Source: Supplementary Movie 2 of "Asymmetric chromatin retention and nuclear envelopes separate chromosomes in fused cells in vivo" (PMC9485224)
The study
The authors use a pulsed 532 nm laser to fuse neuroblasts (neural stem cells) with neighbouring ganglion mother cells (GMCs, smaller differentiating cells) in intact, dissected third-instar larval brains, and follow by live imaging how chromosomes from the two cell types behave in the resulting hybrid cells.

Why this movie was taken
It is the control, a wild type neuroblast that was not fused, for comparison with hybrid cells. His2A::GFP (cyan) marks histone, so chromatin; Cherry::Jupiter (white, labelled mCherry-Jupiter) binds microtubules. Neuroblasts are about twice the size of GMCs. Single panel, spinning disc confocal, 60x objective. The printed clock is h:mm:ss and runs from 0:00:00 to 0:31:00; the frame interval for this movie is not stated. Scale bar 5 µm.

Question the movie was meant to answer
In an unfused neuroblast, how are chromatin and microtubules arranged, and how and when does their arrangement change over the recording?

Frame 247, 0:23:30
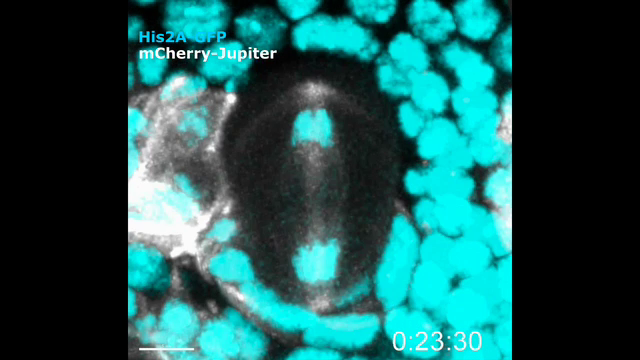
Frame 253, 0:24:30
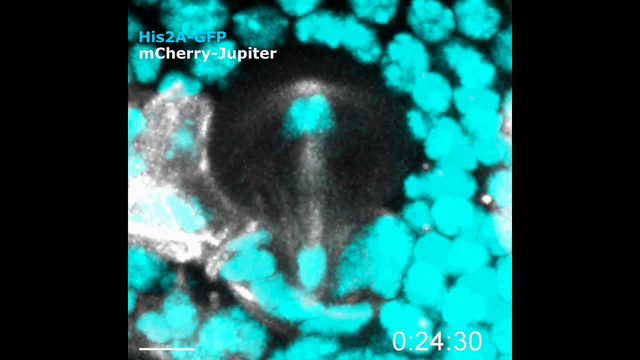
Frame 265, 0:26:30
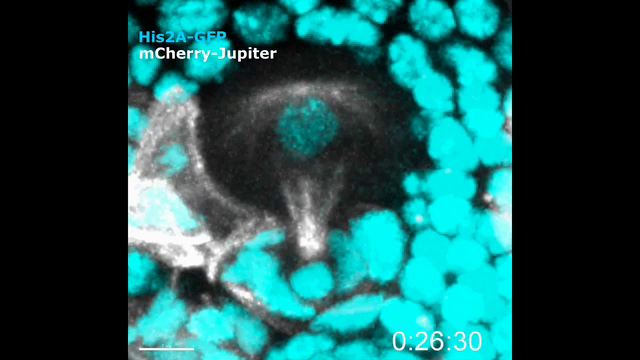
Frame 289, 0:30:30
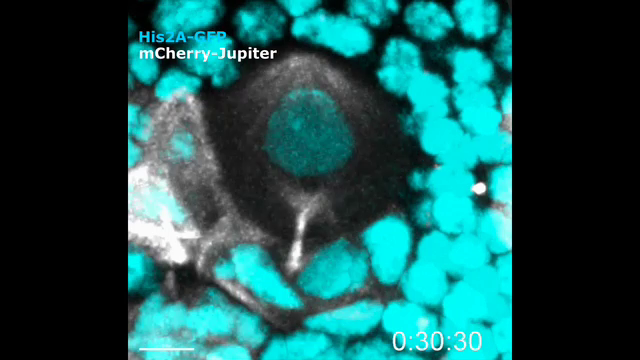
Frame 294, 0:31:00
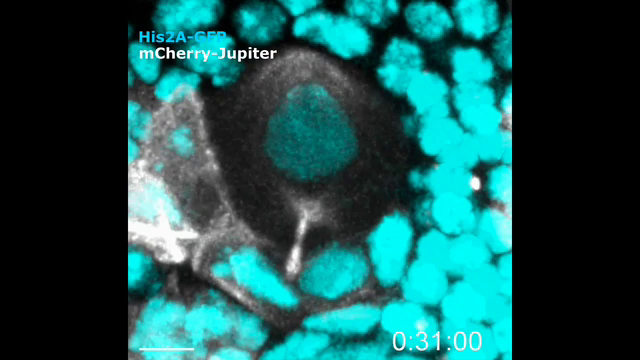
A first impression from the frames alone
The newborn GMC's chromatin and a pale neighbouring nucleus come to look like one smooth nucleus. Seen: a pale, granular His2A mass appears beside the basal chromatid set from about 23:30-24:00 as the furrow forms. At 26:30 the GMC chromatin is a separate dense ball of about 4 µm directly under the midbody. By 27:30-28:30 the two masses touch and form a bilobed body about 7 µm long. By 29:30-31:00 only one smooth, fairly even oval of about 5 by 6 µm is seen, and its centre lies roughly 3-4 µm to the side of the midbody foot. Inference: most likely an older sibling nucleus (perhaps a previous GMC) overlaps the new one, or one of them leaves the plane. The final oval may therefore not be the newborn nucleus alone. Less likely, but relevant in a study of cell fusion, two nuclei share one cytoplasm in an unfused control. Either reading affects what is said about GMC decondensation and size.

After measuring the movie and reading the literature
Two neighbouring nuclei probably overlap after a division
In one recording of one dividing fly neural stem cell, the newborn daughter's nucleus shifts sideways and comes to share one outline with a paler neighbouring nucleus, most likely because the two overlap in the image, although the test that would prove this (depth sections or a membrane marker) is not available.

What cannot be shown comes first. No depth sections and no membrane or envelope marker exist for this cell, so nothing here proves whether two nuclei overlap or join. My substitute, an internal border that survives the merge, gave a mixed answer. This is one event in one cell.

Seen: as the neuroblast divides, its small daughter (the GMC) is pushed into older progeny. A pale, granular nucleus appears at 23:30 as a crescent beside the basal chromatids. At 26:00 the GMC chromatin is a separate ball of 3.6 x 3.2 µm. The dark gap between the two closes by about 28:00. From about 29:30-30:00 a threshold sees one body, 5.9 x 4.0 µm at 292, centred 3-4 µm to the side of the midbody.

The body is not fully even. Its lower part keeps a bright rim and a brightness step, and both move right by 1-2 µm while the right edge of the whole body stays where the pale nucleus's edge was. The midbody foot moves the other way, so it is not stage drift. Area at the merge (20.7 µm2) is near the sum of the two parts (22.6) and then falls to 18.7.

Against this: the step is found only in the lower half after frame 286, and once scaled for brightness it is not clearly larger than steps inside the neuroblast's own single nucleus. The fixed edge and summed area would also fit fusion. The border is therefore a hint, not proof.

Inferred: overlap in depth remains most likely, about 75%. Optical steps were 0.75-1 µm, neighbouring nuclei show overlapping outlines, and in the unfused asl mutant of Movie 6 newborn chromatin seems to join older nuclei and then stands apart (1 of 5 movies opened, by eye). A GMC nucleus alone, with the pale one gone from view, is about 20%. Fusion is about 4%, low mainly because the paper describes it only in laser-made hybrids. The pale nucleus's identity is unknown.

The paper does not mention this neighbour in the text, legends and figures examined; several supplementary images were not opened. Independent movement of a last-born GMC is already published (PMC6138640). What remains is a caution for this movie only: after about 28:00, GMC nuclear size or decondensation should not be read from a simple threshold.

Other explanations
1. By 29:30-31:00 the oval is mainly the GMC nucleus, enlarged, and the pale one has left the imaged depth; the bright rim is then just dense chromatin in one nucleus (about 20%). For: GMC area was already rising before contact, 9.0 to 13.5 µm2 from 259 to 274; weak upper border. Against: the area jumps from 14.3 to 20.7 µm2 in 30 s as the masks join, and the right edge is where the pale body's edge was; PMC8491657 reports GMC nuclei about constant after sealing.
2. Nuclear fusion or two nuclei in one cytoplasm (about 4%). For: single outline, lost gap, summed area, weak upper border. Against: mainly prior knowledge and an ordinary-looking midbody; the paper describes synkaryons only in laser-made hybrids. The pixels do not exclude it.
3. Blur or saturation joining two touching nuclei in one plane: may explain the lost gap at 274-280, and can act together with overlap.
4. Stage drift: unlikely, since the midbody foot moves left (x about 310 to 295) while the GMC nucleus moves right.

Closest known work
PMC6138640 (opened, passages read) is nearest: last-born GMCs can move from their birthplace while neighbours do not. Same: sideways movement of a newborn GMC. Differs: membrane marker, longer time, no nuclear overlap. What is left as new is only a caution about this movie's last three minutes.
PMC8491657 (opened, passages read): GMC nuclei about constant in size after sealing, neuroblast nuclei growing. Same cell and stage; no neighbour overlap.
PMC9485224 (source, passages read): synkaryons in induced hybrids.

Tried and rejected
Largest-step search inside the body against the neuroblast nucleus: weak difference (22.6-27 against 13-18 at 286-292). Absolute step comparison favoured a border, but it is unfair because the neuroblast nucleus is about half as bright; the relative version no longer separates them, so the border claim was narrowed. The a check neuroblast control included microtubule signal and was redone with histone only, with the same outcome. Watershed areas are rough (split misplaced at 277; pale area too small at 259). Summed intensity was not used as histone content because of saturation. Midbody foot at 292 was mis-detected and read from images. Movie 9 is saturated basally. Searches for fusion in unfused progeny and for GMC positioning found no report of such fusion.

